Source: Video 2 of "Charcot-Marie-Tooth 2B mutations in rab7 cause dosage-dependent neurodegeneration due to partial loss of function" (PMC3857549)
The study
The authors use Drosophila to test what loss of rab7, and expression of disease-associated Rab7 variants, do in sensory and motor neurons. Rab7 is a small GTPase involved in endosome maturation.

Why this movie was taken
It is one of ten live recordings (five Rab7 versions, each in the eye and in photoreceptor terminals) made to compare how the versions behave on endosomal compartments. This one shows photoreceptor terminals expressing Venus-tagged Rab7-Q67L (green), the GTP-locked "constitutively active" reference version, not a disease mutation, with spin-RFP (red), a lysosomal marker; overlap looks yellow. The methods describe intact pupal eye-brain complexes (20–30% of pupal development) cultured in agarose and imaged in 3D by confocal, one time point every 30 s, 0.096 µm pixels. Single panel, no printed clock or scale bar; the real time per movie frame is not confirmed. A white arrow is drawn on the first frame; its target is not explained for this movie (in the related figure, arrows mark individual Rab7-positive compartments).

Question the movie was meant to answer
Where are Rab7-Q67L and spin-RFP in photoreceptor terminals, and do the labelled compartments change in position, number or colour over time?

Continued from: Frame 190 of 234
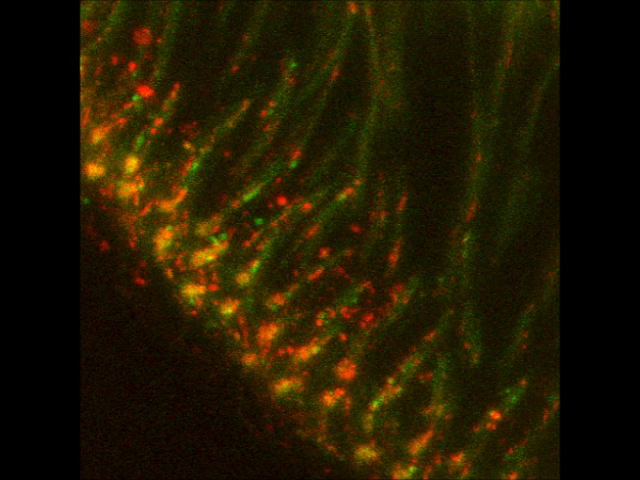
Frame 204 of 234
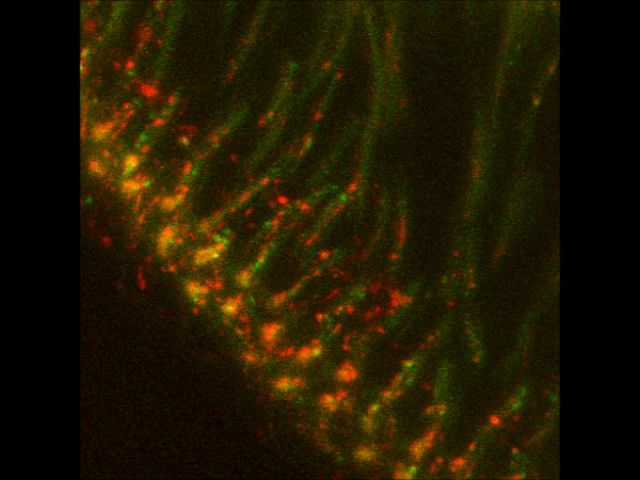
The longer shaft loses its compact Rab7-Q67L streak over about three probable acquisition steps. The streak disperses into diffuse signal at the first step. In the same step, the long-paired Rab7-rich and Spin-RFP spots farther toward the cell body blend into one mixed body, which then elongates and edges toward the cell body. It is the best fusion candidate so far, but the two markers look offset within it again at later steps, so two tightly docked organelles carried together fit at least as well. Spin-RFP spots then line the vacated stretch, so the lysosomal pool remains mobile.

At the convergence point, a distinct Rab7-rich spot re-emerges between Spin-RFP bodies, so the Spinster-rich ending in my last note was not lasting conversion. The long-fixed Rab7-rich punctum keeps its site, although it dims as Spin-RFP comes alongside in the last step. It gains no visible Spinster of its own, so this looks like a passing neighbour. The paired Rab7-rich spots beside the large mixed terminal dim without leaving, while the terminals keep their mixed pools.

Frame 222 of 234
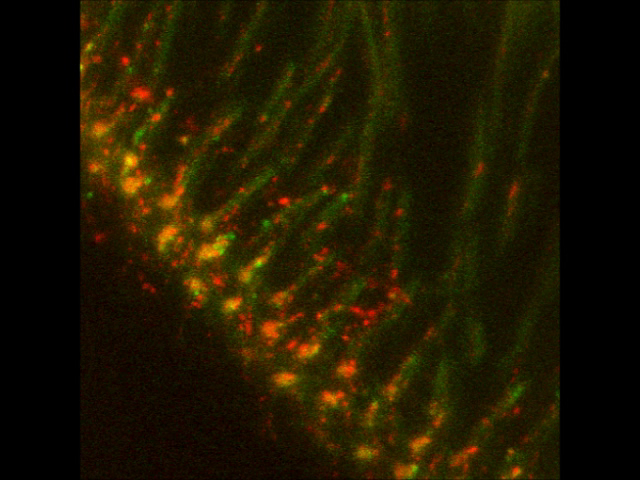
The axons keep shuffling Spinster-bearing organelles past Rab7-Q67L endosomes that hold position, over about four probable acquisition steps. The long-fixed Rab7-rich punctum stays compact and Spinster-poor after its brush with Spin-RFP. At the convergence point, the Rab7-rich spot remains while the adjoining Spin-RFP bodies leave, so their contact again ends without lasting conversion. At the end of the mid-row shaft, a Rab7-rich spot is distinct again, and a Spin-RFP punctum joins it in the last step.

On the longer shaft, the Spin-RFP spots clear from the vacated stretch. The mixed body there comes to look more Spinster-rich and leaves its site, and by the end a mixed streak lies farther toward the cell body. They may be one organelle moving retrogradely, but fusion stays unproven. In an outlying axon, Spin-RFP signal appears successively nearer the cell body in the last steps, consistent with net dynein transport.

Where a mid-row shaft enters its terminal, Rab7-rich signal compacts, looks more mixed and abuts the terminal pool, a possible delivery or close packing. The large mixed terminal keeps its Rab7-rich edge.

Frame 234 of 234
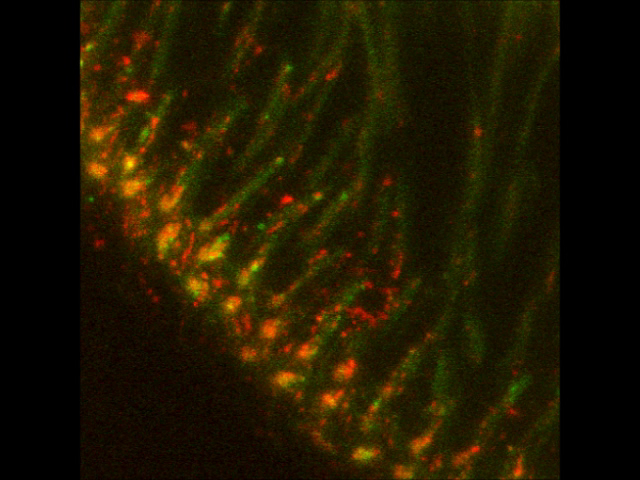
The photoreceptors end as they have behaved throughout, with mobile Spinster-bearing organelles passing a more persistent Rab7-Q67L pool, over about two probable acquisition steps. In an outlying axon, a Spin-RFP spot lies nearer the cell body after each step, at similar spacing. Retrograde carriers in zebrafish axons run at about 1.35 µm/s [PMC3585007], some 40 µm in 30 s, far more than this spot covers, so it probably pauses often or is handed on slowly rather than running steadily. The streak in the next axon vanishes at the first step. A thin Spin-RFP tubule or file of organelles also lengthens between two mixed terminals.

The Rab7-rich spot at the convergence point stays put while a Spin-RFP streak appears toward the terminal and fades. The long-fixed, Spinster-poor punctum also remains. At the end of the mid-row shaft, the newly joined Rab7-rich and Spin-RFP spots partly blend, which could be fusion or close packing.

At the mid-row terminal entrance, the Rab7-rich spot is distinct again, so delivery is not supported. The large mixed terminal keeps its Rab7-rich edge, now drawn closer. Overall, GTP-locked Rab7 permits movement and repeated lysosomal contact, but lasting conversion was never demonstrated here.

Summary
Photoreceptor axons carry endosomes and lysosomes along microtubules and retain a larger pool in their growth-cone terminals. Rab7-GTP recruits motor adaptors for both directions and promotes tethering [PMC6176412], and Q67L is GTP-locked. The movie holds about 40 recorded time points, the first three merely displayed longer; the 39 steps span nominally 19.5 min if each is 30 s.

The arrowed Rab7-rich compartment shifted toward the cell body by frame 24 and was gone from its site by frame 46. In frames 73–100 one shaft's Rab7-rich body repeatedly lengthened, compacted and then disappeared. In frames 105–141 a Spin-RFP body approached a stationary Rab7-rich compartment where shafts converge, and their mixed signal then reversed. In frames 105–204 Rab7-rich signal shifted both ways on a longer shaft and dispersed. Farther up it, a Rab7-rich and a Spin-RFP spot lay side by side from about frame 145 to 190, then blended and moved off. Smaller Spinster-bearing organelles kept rearranging, while most terminals held mixed accumulations. By the end terminal Rab7 had lost about a third of its signal and Spin-RFP about a fifth. Both fell gradually, and the wild-type terminals drift the same way, so bleaching is more likely than maturation.

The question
The movie answers this partly. Location is clearest: both markers overlap in the terminals, while the shafts also contain Spinster-rich and Rab7-rich puncta (frames 1, 50, 234). Crowding prevents proof of shared membranes.

Position changes: shaft organelles rearrange at every step, whereas terminal accumulations mostly stay. One compact Rab7-rich punctum near the large mixed terminal can be followed through the whole movie. Fast tracks are lost, because a carrier at 1 µm/s would cross much of the field between time points.

Local number changes as spots appear, vanish or seem to split (frames 73–78, 190), but focus, which shifted briefly near frame 159, and unresolved clusters prevent a net count.

Marker balance changes reversibly at the convergence point (frames 114–123, 150–159, 190–204) and in the long-followed punctum (frame 150). At the end of the mid-row shaft, Spin-RFP replaced a Rab7-rich punctum at frame 154; movement or overlap could explain that as well as conversion. Lasting conversion is not demonstrated. In the wild-type terminal recording, the patterns change by a similar amount per step, and the GDP-locked T22N recording shows much weaker Rab7 signal. With one recording of each, no difference can be assigned to Q67L.

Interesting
1. Rab7-rich signal stays on the axon-facing side of a large mixed terminal nearly throughout (frames 1–234), fading, splitting and once shifting outward and back. It could be a waiting site for arrival or departure. I am confident of the persistence, less of its meaning. Photoactivating Rab7 there, or in the shaft, would show direction, and super-resolution would test for separate membranes.

2. Spin-RFP alternates between streaks and spots (frames 87–118). Lysosomal tubules may extend and break, or separate organelles may move in file. I am confident of the changing patterns, not the cause. Faster imaging with a luminal lysosomal dye, then kinesin or dynein disruption, would distinguish them.

3. Contact between Rab7-rich and Spinster-bearing organelles lasts very different times: one or two time points at the convergence point, but about ten steps on the longer shaft before the signals blend. Tethering may fail or hold before fusion. I am moderately sure of the long pairing, unsure of fusion. Faster super-resolution imaging with a content-mixing dye, with HOPS or Arl8 depleted, would test it.

